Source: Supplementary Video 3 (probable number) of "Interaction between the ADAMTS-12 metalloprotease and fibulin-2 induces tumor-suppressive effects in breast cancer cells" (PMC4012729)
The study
The authors make human breast cancer cells (MCF-7 and MDA-MB-231) stably produce ADAMTS-12, fibulin-2, both, or neither (empty vector), and compare their behaviour, including invasion, migration, mammosphere formation and tumour growth in mice.

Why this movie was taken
It is one condition of the migration assay. MCF-7 cells producing FLAG-tagged ADAMTS-12 alone were seeded in a 24-well Radius migration plate, in a well with no matrix coating; other wells were coated with type-I collagen, fibronectin or laminin I. Single panel, transmitted-light time-lapse, no fluorescent marker. Migration of MCF-7 cells was assessed at 24 h, but no clock, frame interval or scale bar is given. The paper does not identify the dark object in the lower part of the field.

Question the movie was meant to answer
How much of the cell-free area do ADAMTS-12-producing MCF-7 cells cover on an uncoated surface, compared with the other cell lines?

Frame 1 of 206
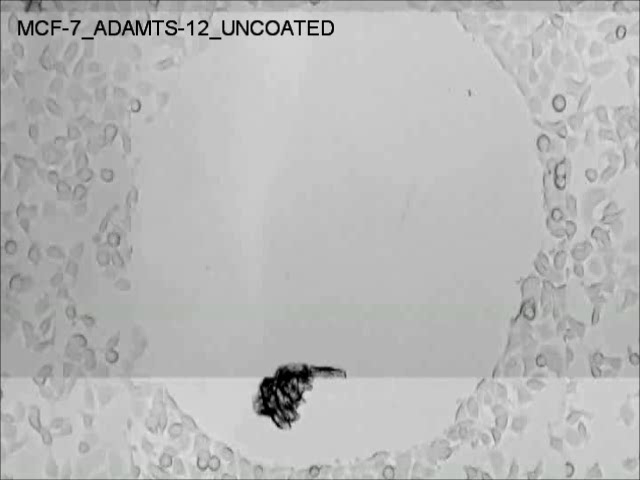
These MCF-7 cells, a luminal breast cancer line that in other studies keeps E-cadherin junctions and moves slowly, often as cohesive groups, surround a round area they have not yet entered. In a Radius plate, a gel spot keeps cells from attaching and is then dissolved, so the border starts without the torn cells of a scratch wound. To advance, border cells must push out actin-driven lamellipodia, grip the surface through integrins and pull neighbours along. With no coating supplied, they probably grip proteins adsorbed from the medium and matrix they secrete themselves. That matrix is where ADAMTS-12, a secreted metalloprotease, could alter adhesion or signalling; fibulin-2, its partner in this study, is not co-expressed here. The test is how much open surface the cells cover.

At the start, the interior is essentially empty and the margin is still nearly circular, so invasion has barely begun. Most cells are attached and flattened, while scattered round ones could be in mitosis or poorly attached. Cells pack more closely along parts of the right and lower border, but leave gaps on the left, so crowding and cell-cell contact differ around the rim. The dark, fibrous clump inside the gap does not look cellular; it may be debris or gel residue.

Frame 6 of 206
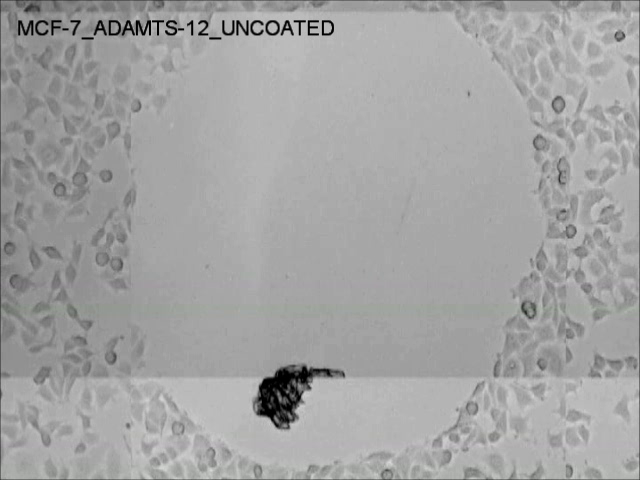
Cells near the rim are already dividing, while the sheet as a whole remodels its contacts and has not advanced as a front. Just behind the lower left rim, a single round cell becomes two small round cells, which then pale and begin to flatten. Beside it, one member of a round pair splits the same way while its partner spreads. Each follows the usual order: a rounded mother is cut in two by an actomyosin ring, then the daughters rebuild adhesions. Elsewhere cells shift, elongate or round up, and on the left round cells change grouping, fitting cells still settling their adhesions.

The margin sits almost where it began, with about 1% of the open area covered. Lamellipodia may be probing the surface, but any protrusions are too small to produce net movement. MCF-7 cells' cohesive junctions and limited traction on an uncoated surface could both explain this, as could simply too little elapsed time; an ADAMTS-12 effect cannot be judged from this well alone. Darker, crisper outlines across the whole field probably reflect focus, not spreading, and an image seam cuts cells along the left margin, making its straight edge unreliable for measuring advance.

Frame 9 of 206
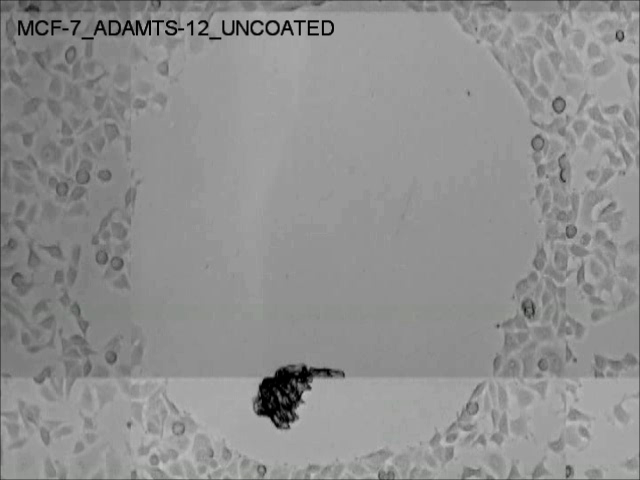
The border is still holding its position, but individual cells are now cycling and probing. At the lower rim, one round cell becomes a closely apposed round pair, most likely completing mitosis: cells round as they loosen matrix adhesions and stiffen their cortex, then an actomyosin ring pinches them apart. The image edge cuts through this pair, so chance overlap is possible. Nearby, the earlier round pair has flattened, as daughters do when they rebuild adhesions, and a previously round cell at the upper left rim has also spread. Farther back on the left, another cell has newly rounded. This strengthens the mitotic reading for some round cells, though others remain round throughout.

On the lower right rim, a cell appears to send a thin process into the open area, ending in a small dark tip. It is probably an exploratory protrusion, but attached debris could look similar. No cell bodies follow, so proliferation and spreading are changing the rim before migration covers measurable area.

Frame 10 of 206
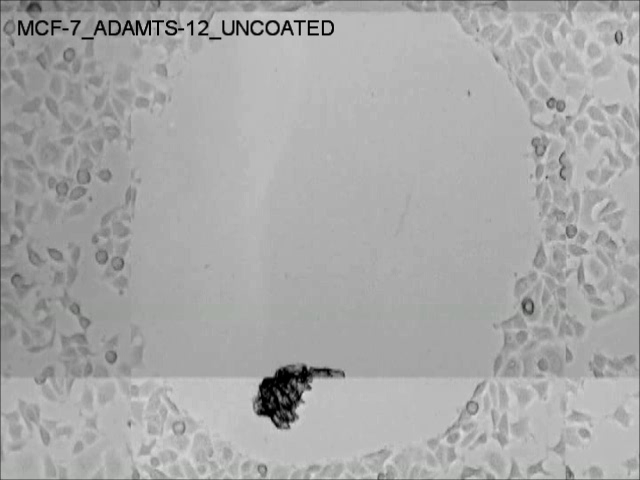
Two cells along the upper right rim have most likely just divided, so this population is cycling on this side of the gap too. One large round cell set slightly back from the edge is replaced by two smaller round cells side by side. Just below it, another round cell at the border becomes a tight, lobed cluster, probably also separating daughters, though overlap with a neighbour is possible. An actomyosin ring would have split each rounded mother, and the daughters have not yet spread again. Such a change within one frame step fits cytokinesis, the fast final phase of mitosis. The round cell on the lower right rim stays round, so it may be earlier in mitosis or simply poorly attached.

The front has not moved measurably. The suspected thin process on the lower right still has no cell body following it. Division adds cells at the rim, so area covered later will reflect proliferation as well as migration.

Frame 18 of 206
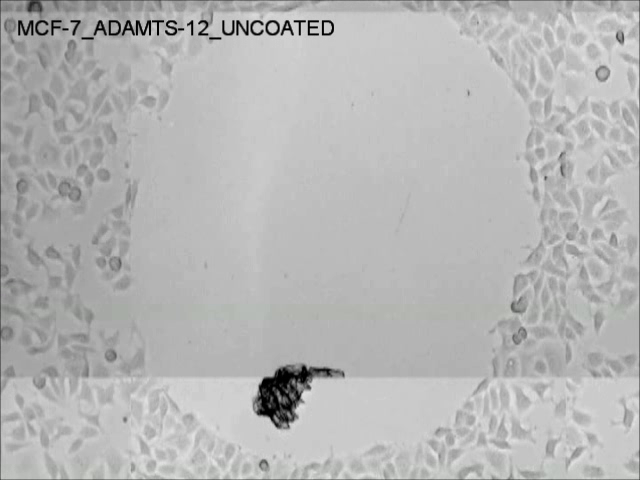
The border cells are completing divisions and re-spreading, so the rim is gaining flattened cells while its net advance stays very small. The two candidate divisions on the upper right rim now have clearer support: the round pair and the lobed cluster below it both flatten into the sheet, as daughters do when the cortex relaxes and integrin adhesions re-form. Farther down, just behind the edge, a round cell stays round for a while, abruptly becomes two-lobed, then loses its dark outline as it spreads. That order fits mitotic rounding, fast cytokinesis and slower re-adhesion better than poor attachment. Another round cell on the lower right becomes a close pair, and a new one rounds up well back on the upper right, so cycling is not confined to the edge.

Short, thin projections tip the right and lower rims, probably exploratory protrusions, although attached debris could mimic some. Cells remain mostly in contact, so any early advance appears cohesive, with re-spreading daughters probably contributing.

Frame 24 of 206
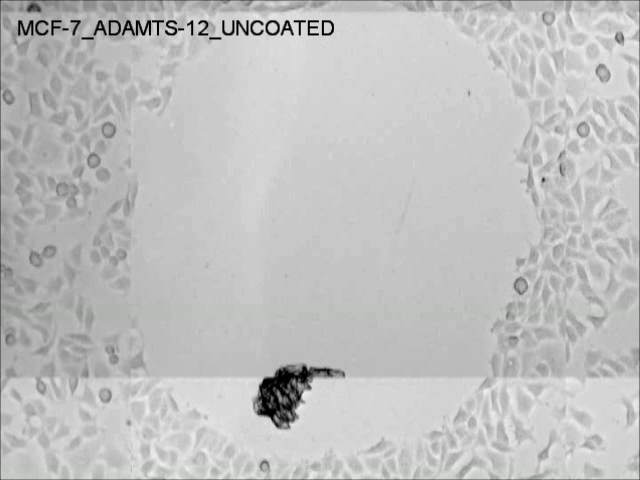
More cells are entering what is probably mitosis, both at the rim and well behind it, while the edge gains only about 1% of the starting area. The clearest case is on the lower right rim: a border cell that was flat and elongated draws itself in, becomes a smooth sphere and stays round without dividing. That fits mitotic entry, when cells dismantle most focal adhesions and a contractile actomyosin cortex and osmotic pressure round them up; detachment before death is possible, but there is no blebbing. Other cells newly round on the upper left and upper right, away from the edge, so open space is not required.

Just below the rounding cell, the dark border cell that had stayed round from the start gives way to a small dark body beside a paler one, and both fade into the edge. That favours a late division over poor attachment, though overlap with a neighbour is possible. The close pair below it also loses its sharp outline as re-adhering daughters would. The round cell in the upper right corner and the one on the bottom rim remain round, so arrest or poor attachment becomes more plausible for them.

Rim cells still extend short points, but the gap remains essentially uncovered. A rounded border cell temporarily gives up its traction, so division may briefly hold back the edge locally.

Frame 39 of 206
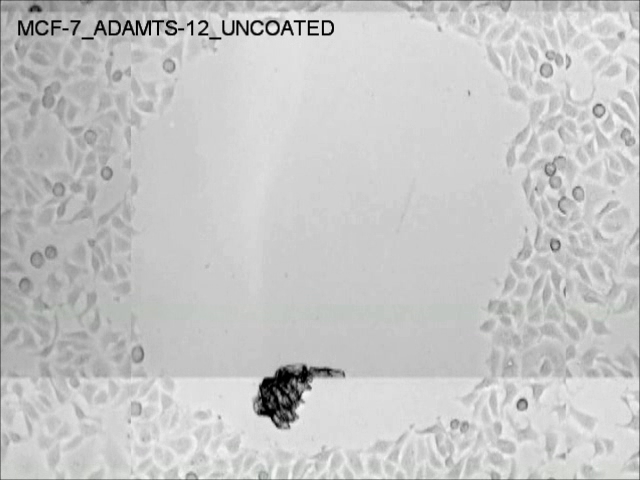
The sheet is turning cells over quickly through mitosis, and the rim is making a small, uneven advance. The border cell that had rounded on the lower right now splits into a close pair, and a flat, spiky cell soon occupies that stretch of edge. Mitosis therefore explains its rounding better than detachment. Another round cell, set back on the upper right, becomes two-lobed, pales and flattens into the sheet: cytokinesis is abrupt, while rebuilding adhesions takes longer.

New rounding continues, including a cell just behind that lower right edge and a cluster farther up the right rim, probably including fresh daughters. One dark, round cell in this cluster has kept a curved neighbour or process throughout without dividing, so delayed mitosis, poor attachment or death remain possible.

Flattened cells now reach slightly farther inward along the lower rim, staying mostly in contact. Division supplies cells there, but this small gain probably also needs spreading and traction; ADAMTS-12's contribution cannot be separated here.

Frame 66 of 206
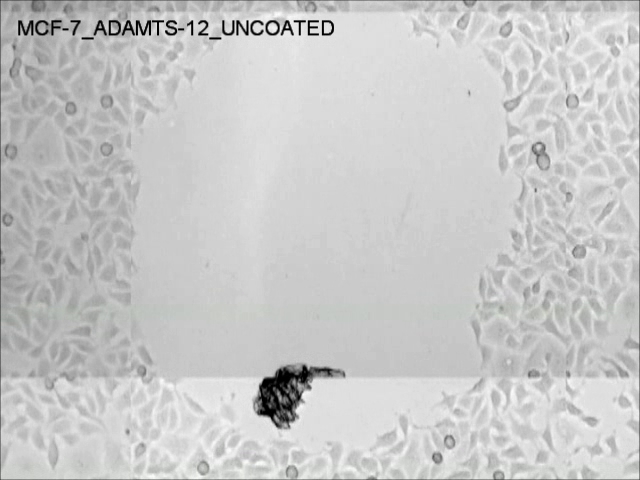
The sheet is now advancing slowly and cohesively into the gap. Cells along the right and lower rims have moved in by roughly a cell width or less, still largely in contact, and about 15% of the starting area is now covered. Cells behind them are more closely packed, especially on the left. Well-spread cells at the lower left rim suggest lamellipodial traction, while daughters spreading behind probably add crowding pressure; this view cannot separate the two.

Divisions continue behind the right rim: at least four round cells there split into close pairs that soon flatten, some near the edge and some well back. Mitosis is therefore adding cells inside the sheet as well as at its edge.

One dark, round cell near the right rim shifts slightly toward the gap without dividing or flattening, perhaps carried by neighbours, and its centre becomes bright inside a thick dark outline. Its persistence and bright centre favour vacuolation, poor attachment or death over mitosis. The curved outline noted earlier comes clear of an image seam as a separate pale cell that stays pressed against it. Near the end of the interval that neighbour draws up into a crisp sphere, as if entering mitosis, while the dark cell does not change. Most of the gap remains open.

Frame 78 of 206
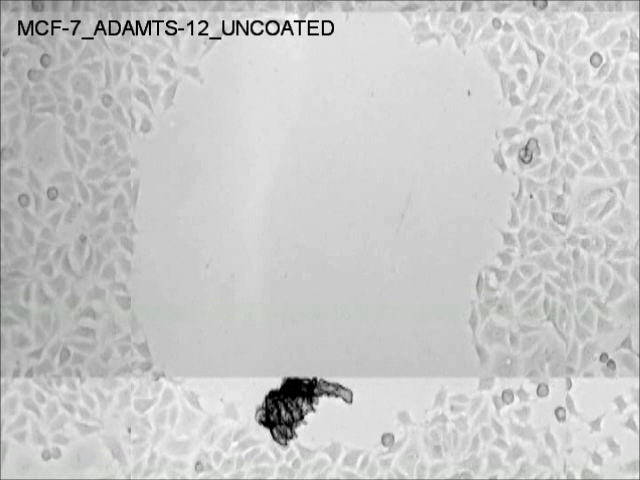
The sheet is still cycling briskly while the front gains little ground, about 2% of the starting area. On the upper right rim, a flat border cell rounds up, stays spherical for several frames, splits into a two-lobed body and then re-spreads at the edge. More round cells on the right become close pairs, including one set back on the upper right, one farther down and one near the lower right corner. On the lower rim, a border cell newly rounds, probably entering mitosis, which would temporarily remove its traction from the edge.

The round neighbour pressed against the long-lived dark cell stays spherical for several frames, then abruptly loses that shape, and the two now form one elongated, folded outline with a small rounded body inside. The neighbour may be dividing or re-spreading against the dark cell, or folding around it; cell-in-cell uptake (entosis, which MCF-7 cells are known to perform mainly when deprived of matrix [PMC12524069]) is possible, but overlap or a dying cell could look the same.

The dark clump shifts toward the lower rim without matching cell movement, so it is probably drifting passively.

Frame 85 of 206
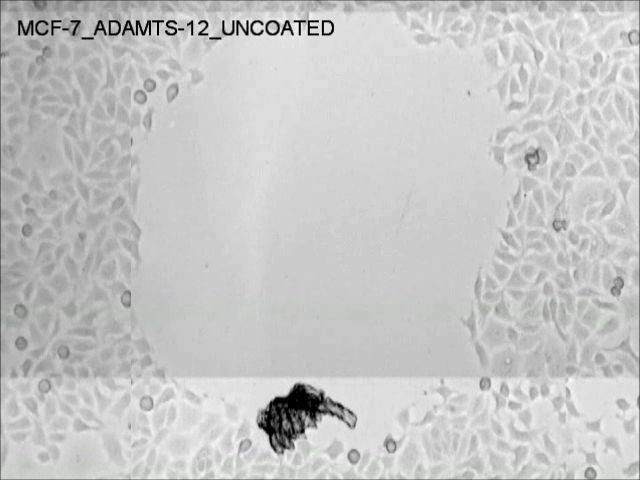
The sheet is in a busy spell of mitosis on all sides of the gap, while its edge stays almost where it was. One cell just behind the lower left rim gives the clearest entry: flat and polygonal at first, it darkens, draws in and becomes a sphere. Others round at the upper left and lower rims, so border cells are temporarily giving up spreading and probably traction in several places.

Divisions are finishing deeper in the sheet. Round cells in the left and upper right areas each split into close pairs that then pale and flatten. On the lower right, a cell that rounds early in the interval ends it two-lobed, consistent with entry through cytokinesis. So many divisions could reflect partial synchrony after plating, but chance would also do.

The long-lived dark cell and its neighbour briefly show overlapping outlines again, then compact into a dark body. Stable engulfment is therefore not established; overlap or death remains plausible.

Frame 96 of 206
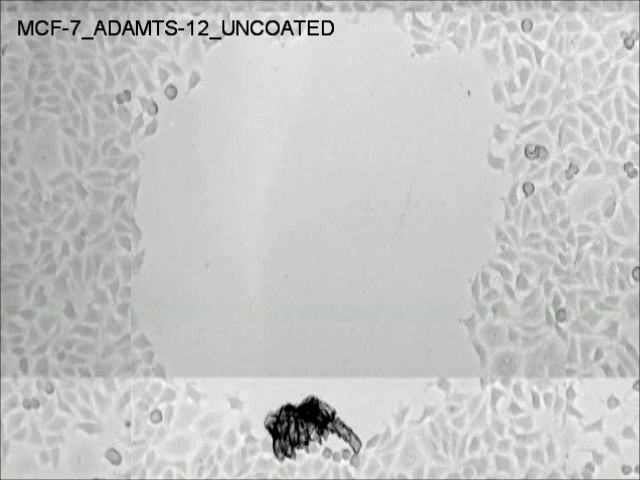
The sheet is completing a cluster of divisions, and the daughters' re-spreading adds cells to an edge that still gains little ground. The round cell on the lower right rim gives the fullest sequence: it stays spherical, splits abruptly into a close pair, then pales and flattens as re-adhesion begins. Below the dark clump, two large round cells give way to a row of four smaller ones, most simply explained by two nearby divisions. Pairs also form at the upper left rim and in the right-hand sheet, while other cells newly round on the right, so cycling continues.

A tapered cell next to the clump reaches slightly farther along the lower rim, where re-spreading could contribute as much as migration. The spiky cell on the lower right rim keeps its point but scarcely advances, so protrusion there is not becoming cell-body movement.

The long-lived dark cell and its neighbour again resemble a ring around an inner body. This recurrence keeps cell-in-cell uptake possible, but does not rule out overlap or death.

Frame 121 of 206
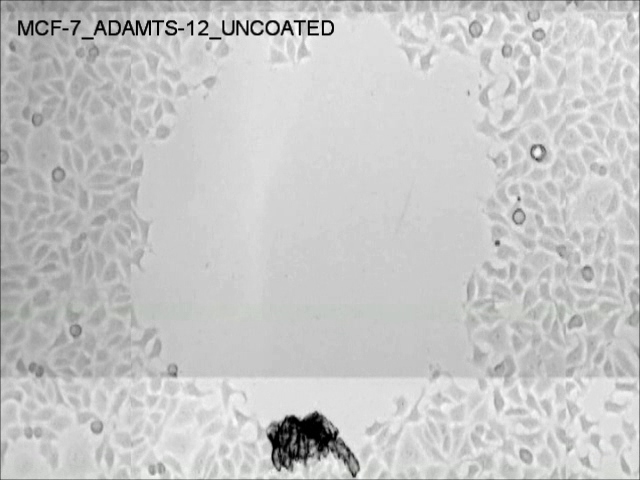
The rim is becoming more protrusive and is gaining ground faster than in the previous interval, while the sheet keeps dividing. On the lower rim, cells flanking the dark clump stretch into tapered shapes with long thin points and most keep contact with neighbours behind. At the upper left rim, one cell moves in on a thin stalk that still joins it to the sheet. This suggests that lamellipodial protrusion and traction are starting to outpull local cohesion. Spiky groups on the upper rim now come into view, and the upper right and lower left rims also move inward; the right side gains roughly half a cell width and the left side least. About a quarter of the starting area is covered and most of the gap stays open.

One cell just behind the lower right edge draws in, rounds, splits into a pair and re-spreads. Near it, a large flat cell rounds into an unusually big sphere, then breaks up into smaller outlines and pales, probably a division. Its size could reflect extra DNA content.

The long-lived dark cell is now a thick ring with a bright centre and no distinct inner body, resting on or within a flattened cell. A large vacuole, digestion of an engulfed cell or dying are possible. A second small dense body appears at the right rim, joining one seen there since early on; these may be apoptotic fragments or debris.

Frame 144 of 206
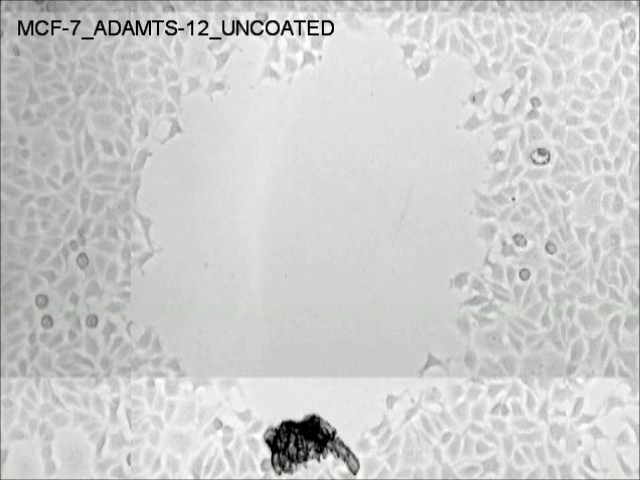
The sheet is still creeping inward as a connected front, with protrusion at the edge and division just behind it. Beside the dark clump, a tapered border cell first stretches a long point along the lower rim, then shortens it without being followed by its neighbours, so that reach did not become lasting traction. A cell directly behind it draws into a sphere, splits into a close pair and ends as a small dark cell beside a paler, flattening one: daughters re-adhering at different speeds. The pointed cell stays spread throughout, so its retraction is not explained by its own mitosis.

At the lower left rim, a round border cell spreads rapidly and a row of flattened cells then holds slightly more ground, so re-spreading contributes to advance. Spiky cells on the left, upper and lower right rims reach only a little farther while remaining attached behind, some by narrow stalks. Fresh round cells deep on the left and right show that cycling continues.

The long-lived ring cell widens into an oval with a bright interior and a dark inclusion against its wall. That favours vacuolation or degeneration over mitosis, although digestion of an engulfed cell remains possible.

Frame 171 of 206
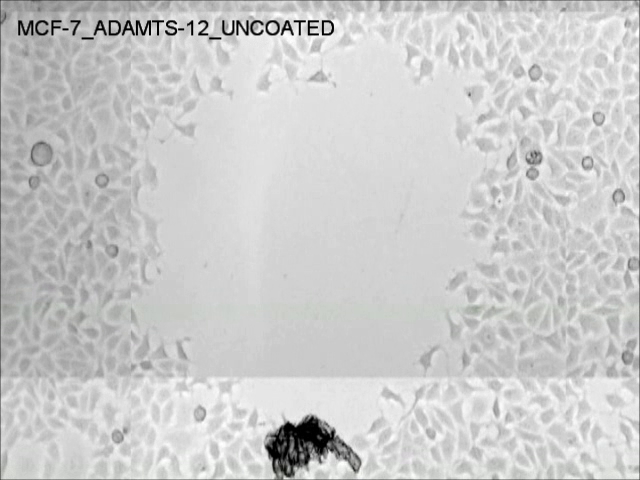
The sheet keeps gaining ground mostly at its ragged right, left and upper rims, where spread cells reach slightly farther in while staying in contact behind, but most of the gap is still open. Division remains fast compared with this advance. Behind the right rim, three neighbouring round cells split and flatten at nearly the same time. At the rim itself, a cell rounds, splits into a pair and re-spreads within the interval, so the edge loses its grip there only briefly.

In the left sheet, an unusually large sphere appears, nearly twice as wide as its round neighbours. It is probably a second giant cell entering mitosis, perhaps polyploid, though it has not divided.

The long-lived ring cell loses its single bright centre and becomes dark and coarsely lobed. This strengthens degeneration, although breakdown of engulfed material could look similar. A round cell touching it breaks into smaller bodies that soon fade into the sheet, most likely a division, so the ailing cell does not obviously stop its neighbours cycling.

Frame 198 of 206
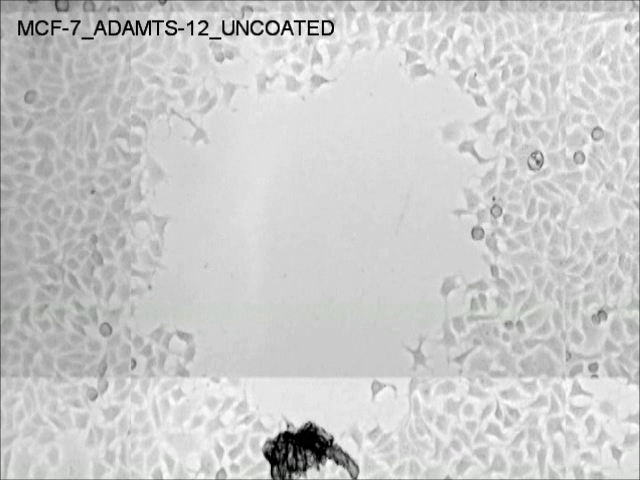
The front is becoming less cohesive in places: on the lower right rim, a spiky cell pulls away from its neighbours, moves slightly into the gap and becomes star-shaped, with several thin processes. A second cell nearer the clump also ends up apart from the sheet. Thin tethers may remain, but my description of a fully connected advance no longer holds here. Both cells probably weakened their junctions while gripping at several points, which stretches them without moving them far; most of the gap stays open.

The giant sphere in the left sheet becomes two-lobed, then pales and flattens, so it was most likely a large dividing cell. Below the right rim, another cell rounds, elongates, splits and re-spreads. At the right rim, two round cells now sit where traction is probably lost temporarily.

The long-lived cell returns from its lobed state to a ring with bright compartments. That weakens steady breakdown and favours persistent vacuolation, though an engulfed cell remains possible.

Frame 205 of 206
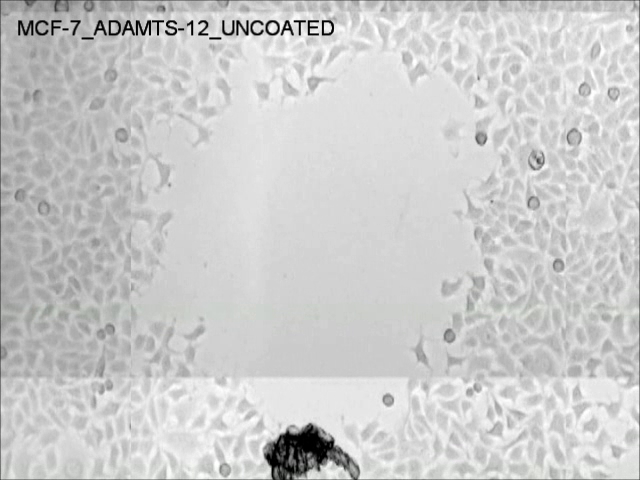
At the end of the movie, cells at the edge are still dividing while the front has almost stopped gaining ground over these last frames. Both round cells at the right rim divide, the upper one first, and their daughters flatten back into the edge within a few frames, so their loss of traction was brief and mitotic. Two neighbours farther back split almost together, while a large cell beside them draws up into a sphere and stays round. On the upper right rim, a spiky border cell pulls in its tail and rounds, and another rounds on the lower right rim; both are probably entering mitosis.

The isolated cell near the clump also becomes a sphere and stays round. Mitosis is likely, but detachment or death is possible because no division follows. The star-shaped cell draws in some processes and narrows with little advance, so leaving the sheet has not produced sustained migration.

The long-lived cell keeps its bright compartments, consistent with persistent vacuolation. These cells have covered about 40% of the uncoated area and left the rest open; proliferation probably supplies part of that gain. Whether ADAMTS-12 limits or aids it cannot be read from this well alone.

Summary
These MCF-7 cells close open space by adding cells through division while border cells spread and pull inward, mostly in contact. No clock is given, so times are frame numbers. At frame 1 the sheet is patchy and the gap nearly round. Cells divide from the first frames (by frame 4) to the last: they round up, split abruptly, then flatten more slowly as they presumably rebuild adhesions. Through frame 78 the sheet fills its own spaces, parts of the right rim move in by two to three cell widths and the lower rim also advances. After that the right rim moves at about half its earlier rate and nearly stops after frame 171, while the upper and left rims become spiky and gain ground by frames 121 to 205. Covered area rises to about 15% of the starting gap by frame 66, 25% by 121, 36% by 171 and 41% by 205. Border cells lose their spread shape during mitosis, probably interrupting traction briefly. By frame 198 a few cells have separated near the lower right, without sustained migration. At frame 205 the sheet is densely packed around a ragged gap.

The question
These ADAMTS-12-producing cells cover about 40% of the starting area on the uncoated surface by frame 205 and leave most of it open. Measured the same way over the same frames, the uncoated control well covers about half, the fibulin-2 well a little over half and the double-producing well about 45%. ADAMTS-12 cells therefore cover least of the four, by a modest margin. That is one well per condition. The control and double-producing wells also start with some cells inside the gap, whose growth adds to their coverage, so the difference cannot be pinned on slower migration or on ADAMTS-12 itself. The figures are rough: the top of the gap lies outside the view, an image seam lies along the left edge, the zone swept by the clump was left out, and there is no scale or clock to give a speed or identify the 24 h point. Division and migration both contribute and cannot be separated.

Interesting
First, a long-lived cell behind the right rim has a bright centre by frame 57, looks folded together with a round neighbour (78), is a bright-centred ring at 121, turns dark and lobed (171) and then shows bright compartments (205). It could be a cell-in-cell structure or a vacuolated, failing cell. Entosis in MCF-7 is described mainly under matrix-deprived conditions (PMC12524069), so confidence in either is low. Membrane and lysosome dyes with confocal imaging, plus a ROCK inhibitor to block entosis, would test this.

Second, unusually large cells round up and divide (frames 105 to 121, and between 165 and 198). They start as large flat cells and could be polyploid cells that still cycle. I am fairly confident of the size and division, but not of ploidy. A histone reporter with DNA-content measurement would show ploidy and daughter number.

Third, the right rim advances early and then slows while other rims move later. Local density, uneven secreted matrix or division could explain this. I am moderately confident of the pattern. Tracking cells with division blocked, then staining matrix and focal adhesions, would separate these causes.

